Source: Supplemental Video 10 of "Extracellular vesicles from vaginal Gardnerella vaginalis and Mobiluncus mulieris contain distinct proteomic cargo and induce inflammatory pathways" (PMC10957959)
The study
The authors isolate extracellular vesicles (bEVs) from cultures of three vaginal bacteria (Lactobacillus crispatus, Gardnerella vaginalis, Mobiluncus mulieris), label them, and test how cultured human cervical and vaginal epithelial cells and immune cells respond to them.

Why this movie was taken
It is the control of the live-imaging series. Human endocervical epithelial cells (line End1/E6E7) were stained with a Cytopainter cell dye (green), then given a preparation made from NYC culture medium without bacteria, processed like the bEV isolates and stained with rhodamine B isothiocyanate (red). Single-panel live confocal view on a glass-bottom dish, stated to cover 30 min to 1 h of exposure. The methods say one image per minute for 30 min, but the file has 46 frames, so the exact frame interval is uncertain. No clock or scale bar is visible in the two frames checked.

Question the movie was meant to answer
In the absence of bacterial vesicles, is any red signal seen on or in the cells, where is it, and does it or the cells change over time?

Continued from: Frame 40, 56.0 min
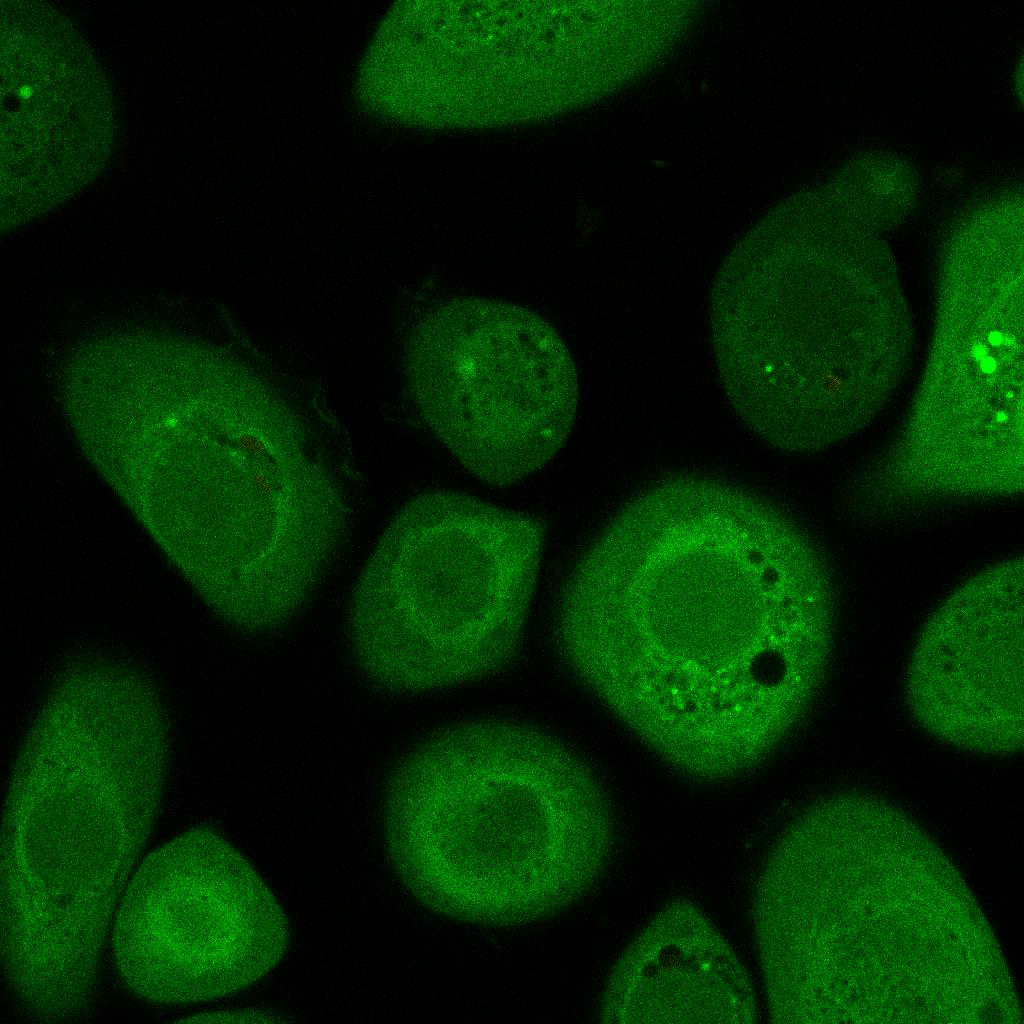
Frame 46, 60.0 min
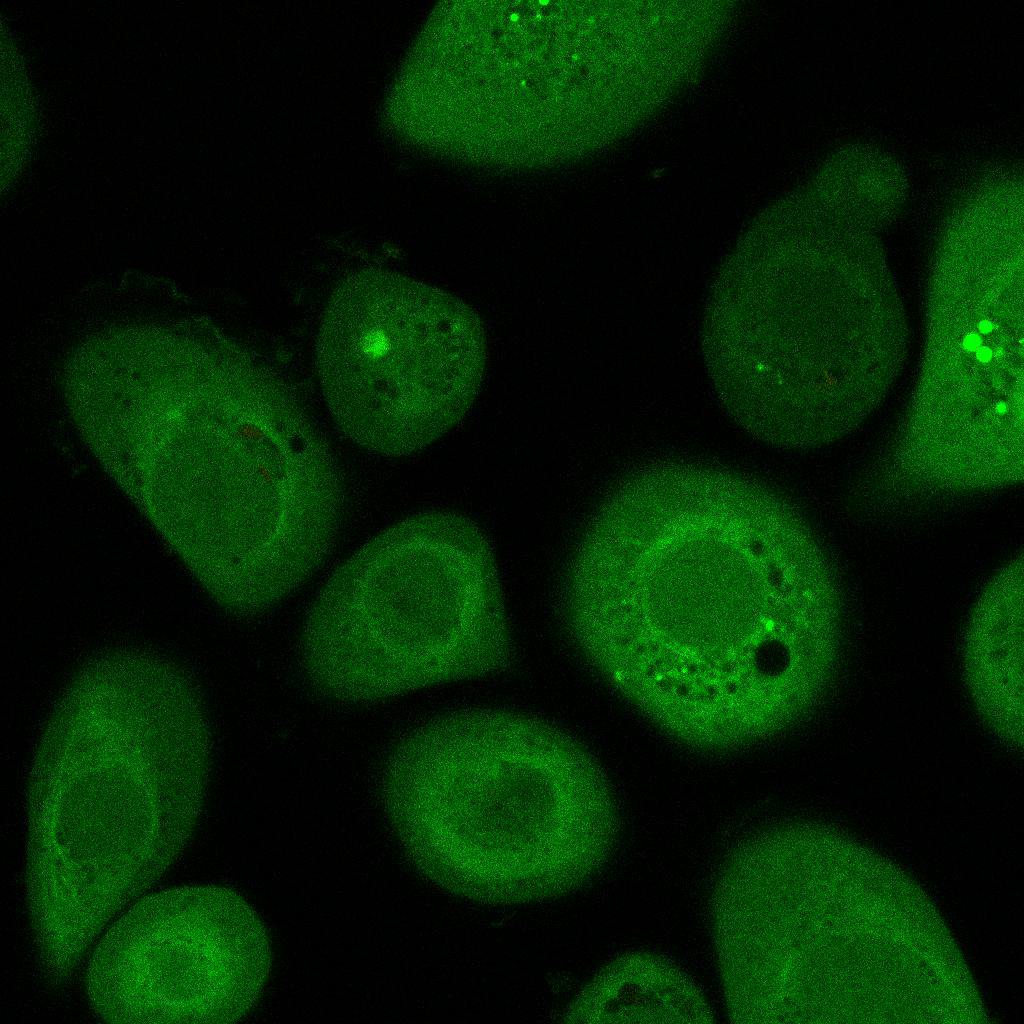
The endocervical cells are still crawling at the end of exposure. The small top cell turns away from the slender cell, as its sharpened near end suggested: that tail blunts within about a minute, then the cell moves steadily toward the left cell behind ruffles. Its Cytopainter-rich patch brightens over the last minutes, perhaps as membranes gather near the centrosome, though a focal shift could do the same. The slender cell loses its old upper corner while a new trailing corner sharpens lower on the same side, so its rear tension and adhesion have probably been redistributed. The lower vacuolated cell also retracts its point.

The disc beside the upper-right partner stays small and overlapped with it, keeping a bright spot of its own. It fits a neighbouring cell seen in partial section, though this plane cannot tell sliding from rounding up.

Rhodamine remains in small internal patches in the left and partner cells and is barely detectable in the lower cell. The partner's patch holds its raised level for most of this interval, then dims in the last minute. No surface coating or general gain appears. Medium alone therefore gives sparse background here, whether stored dye or autofluorescence, while the crawling cells stay intact and motile.

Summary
These cultured endocervical epithelial cells behave as motile, loosely coupled individuals that keep an endosome–lysosome system beside the nucleus. Labelled times assume the stated 30–60 min window, as the frame interval is uncertain. From 30 to 37 min, cells crawl behind ruffles, and the slender cell holds a tapered, anchored rear before it recoils, probably when actomyosin tension overcomes adhesion. From 40 to 48 min, cells meet without evident sealing, repolarise and separate, and the upper-right cell shrinks to a small disc overlapping its partner. By 52 min the slender cell has re-formed a taper, which it later retracts; by 60 min the small top cell has turned away and reached the left cell's side. The puncta-rich cell stays near its place but rounds from an elongated shape, keeping one large vacuole. Rhodamine remains in small internal patches that travel with their cells: steady in the left cell, weakening in the lower cell, and rising in the partner. I saw no clear death, division or toxic response, though the disc cell's fate is unresolved.

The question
Yes, some rhodamine-channel signal is present without bacterial vesicles, but it is sparse and faint. Inside cells it lies in perinuclear, mostly dye-excluding compartments: in the left cell throughout, in the lower vacuolated cell until about 41 min and only barely after that, and in the upper-right partner as a trace that more than doubles between 44 and 52 min, then stays raised until the last minute. The partner's gain is confined to one compartment and coincides with new puncta in view, so filling and a focal shift are both possible. A clump at the puncta-rich cell's edge is labelled from 30 min until it fades near 44 min, and is probably adherent; a speck drifts past at 48 min. No general surface coating or field-wide gain appears, and most cell changes look like ordinary motility. In the companion movie of endocervical cells given L. crispatus vesicles, over ten times more area is labelled at the same threshold, including bright aggregates. Origin is answered only partly. Bleed-through follows Cytopainter evenly and cannot explain patches in dark compartments, but the movie lacks the first 30 min and an undyed control, so early dye uptake and autofluorescence remain open.

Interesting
1. Three cells' rhodamine compartments behave differently: steady, fading and rising. A field-wide change in illumination or dye would not do this; local trafficking or movement through the optical section could. They may be residual bodies holding autofluorescent lipofuscin, or endosomes holding dye; for other dyes, medium proteins and lipoproteins can carry label into cells without vesicles (PMC5699187). The placement is fairly certain, the identity uncertain. Undyed cells, z-stacks, spectral imaging and LAMP1 or LysoTracker labelling would test it.

2. The puncta-rich cell shows fewer bright puncta by 60 min, about 50 falling to under 40, as it rounds, and dark vesicles are easier to see around its nucleus. Lysosomes could be swelling, fusing or losing dye, but Cytopainter also dims by roughly 10–25% across cells, so bleaching or a focal shift could look the same. I have low confidence; z-stacks with pH-sensitive and lysosomal probes, with reduced illumination, would help.

3. Cells meet, deflect and part rather than form lasting junctions, suggesting contact inhibition of locomotion or immature adhesion; in neural crest, losing E-cadherin is what permits such repulsion (PMC4552721). The separations are clear, the mechanism is a guess. E-cadherin and membrane imaging at low and confluent density, with contact-angle tracking, would test it, and show whether sparse cells represent the barrier that meets bacterial vesicles.

